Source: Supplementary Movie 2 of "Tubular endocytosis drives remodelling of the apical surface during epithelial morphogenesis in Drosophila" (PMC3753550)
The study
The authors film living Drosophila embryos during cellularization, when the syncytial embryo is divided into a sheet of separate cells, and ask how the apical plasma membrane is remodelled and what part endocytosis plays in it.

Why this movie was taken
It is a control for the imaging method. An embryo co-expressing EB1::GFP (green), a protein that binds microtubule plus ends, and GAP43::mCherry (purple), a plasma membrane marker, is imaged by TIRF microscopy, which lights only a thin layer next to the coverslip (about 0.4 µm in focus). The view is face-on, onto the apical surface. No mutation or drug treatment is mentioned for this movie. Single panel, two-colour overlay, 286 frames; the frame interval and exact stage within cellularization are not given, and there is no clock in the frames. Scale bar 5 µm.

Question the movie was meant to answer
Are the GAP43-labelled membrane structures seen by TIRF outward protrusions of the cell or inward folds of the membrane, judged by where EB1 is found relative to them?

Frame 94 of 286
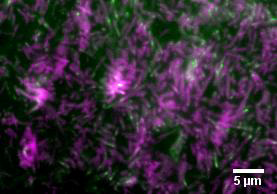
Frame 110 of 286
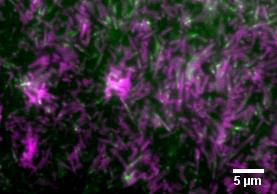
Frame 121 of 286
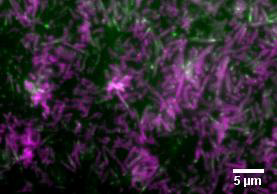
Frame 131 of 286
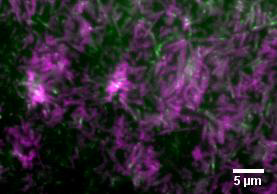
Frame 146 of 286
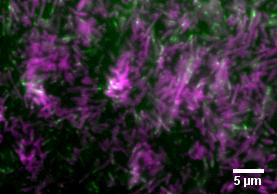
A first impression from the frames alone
EB1 point runs several micrometres along a straight membrane line that outlasts it. Seen: a straight EB1-bearing line with weaker GAP43 is conspicuous at frames 121-123 and mostly lost from EB1 by 131. The notes tracked an EB1 point moving about 4 µm along it, at about 0.3 µm per frame at first, with a fainter GAP43 line remaining. Inference: a microtubule may grow inside, or push out, a protrusion longer than most of its neighbours. Growth just under the membrane is the alternative.

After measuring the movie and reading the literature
Microtubule tip runs along a straight surface line
On the surface of a fly embryo, one growing microtubule tip travels about 4 µm along a straight line that stays visible for several frames after the bright tip fades, but the compressed colours of this movie cannot prove that the line is a membrane finger or that the microtubule pushed it out.

What this movie cannot show comes first. The reader asked whether a membrane finger's tip advances with a microtubule tip. In this file colour is stored in coarse 16-pixel blocks while brightness is sharp, so a bright EB1 spot appears in both displayed channels. Its apparent change from green to white falls on a block edge. I then measured coarse colour. The line left behind does look more magenta than before (a drop of 0.54 over the whole line), but 16% of random ridges, and 29% of those that start greenish, change by at least 0.5 over a similar time. So this event does not prove that the lasting line is membrane, and bleed-through is not excluded by colour.

What is seen, in one event: over frames 109-123 a greenish EB1 point moves 3.9 µm along a straight line, at 0.36 and then 0.16 µm per frame. A line remains brighter than before for several frames (contrast 6.9 before, 28.9 during, 14.9 after) and is back to baseline by frames 135-142. Motion of this kind is common here: 93 tracked fast straight runs exceed 2 µm and 17 exceed 3 µm. If microtubules grow as in the later epidermis, 0.30 µm/s, the frame interval would be near one second; that is inference.

The lasting line is not a rule. Of 64 long runs, seven left a ridge that had not been there before, and only one of those clearly became more magenta; paths usually carried a ridge already. That ridges lie along paths more than beside them fits microtubules running along existing fingers, but ridges in brightness may also be EB1.

The likeliest reading, about even odds, is still a microtubule growing along or inside an apical finger. It leans on the authors' statement from original data that EB1 is seen trafficking inside GAP43 protrusions and on GAP43-only Movie 1, where straight lines of about 5-8 µm exist at one site without any green label. Growth just under the membrane remains possible, above all early, when the spot is almost EB1-only.

Figure 1 and Supplementary Figure S2 show the protrusions without EB1. Microtubules growing into epithelial protrusions are known from dorsal closure, and microtubule tips can draw out membrane tubes in vitro. Nothing new about mechanism is shown. Whether microtubules extend these fingers needs uncompressed separate channels and microtubule depolymerisation.

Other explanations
1) The microtubule grows under the apical membrane, with or without a protrusion lying over the path. FOR: early spot nearly EB1-only (0.78); line colour not shown to be GAP43. AGAINST: only indirect, the authors' statement and the existence of such fingers. About 25%.
2) The lasting line is residual EB1, or its magenta part is luma leak or bleed-through. FOR: leak shown; colour shift within chance. AGAINST: the late index is that of an ordinary ridge (-0.55; ridges' median -0.33), and Movie 1 lines need no GFP. About 20%.
3) Rod rotating into the plane, or drift. FOR: the line's height changes (y 36 to 41 to 39). AGAINST: the spot travels along the line while neighbours shift far less. About 5%.
4) The microtubule pushes the protrusion out: a special case of the best explanation, about 10%. FOR: no line ahead in the few clear frames, and the point slows. AGAINST: early membrane signal weak; a finger settling into the TIRF layer looks the same; 57 of 64 other runs left no newly appeared ridge.

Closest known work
Nearest: PMC3753550 (source, opened), same movie: reports EB1 moving inside GAP43 protrusions. Left as new: only this event's track and speed, and the file's colour limit; no new biology shown. PMC5339884 (opened): dorsal closure; cites Jankovics and Brunner 2006 for microtubules growing into protrusions, shows Tubulin-EGFP doing so, EB1-EGFP growth 17.9 µm/min; different stage and cell edge. PMC7090928 (opened, passages): EB3 plus a membrane-bound partner lets dynamic microtubules extend membrane tubes in vitro; precedent only. PMC10897427 and PMC12697985 (opened, passages): microtubule-based protrusions in wing and polar cells; no EB1 tip tracking in passages seen. PMC12839969 (abstract in search only): actin-rich villous protrusions in syncytial embryos.

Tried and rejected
(a) Displayed-colour kymograph seemed to show GAP43 at the EB1 tip; rejected because the change falls on a 16-px colour block edge. (b) Colour shift of the line to magenta, kept in my first draft as evidence for membrane and against bleed-through; the null test failed it, so that claim is withdrawn. (c) Generality: 64 long runs; median ridge contrast 6.8 before, 16.2 at the end, 9.4 after, lateral controls -1.8 and -4.0; 7 appear and stay, colour clearly more magenta in 1 of 7, about unchanged or greener in the rest. (d) Automatic straight-line search in Movie 1 mostly found textured ridges, replaced by viewing. (e) The colour index is unstable when luma contrast is low (event before: -10.7; one segment at frame 133: 26.6). (f) Slow-track percentiles were NaN in a check, redone in a check. Could not be run: microtubule drug, raw channels, interval.

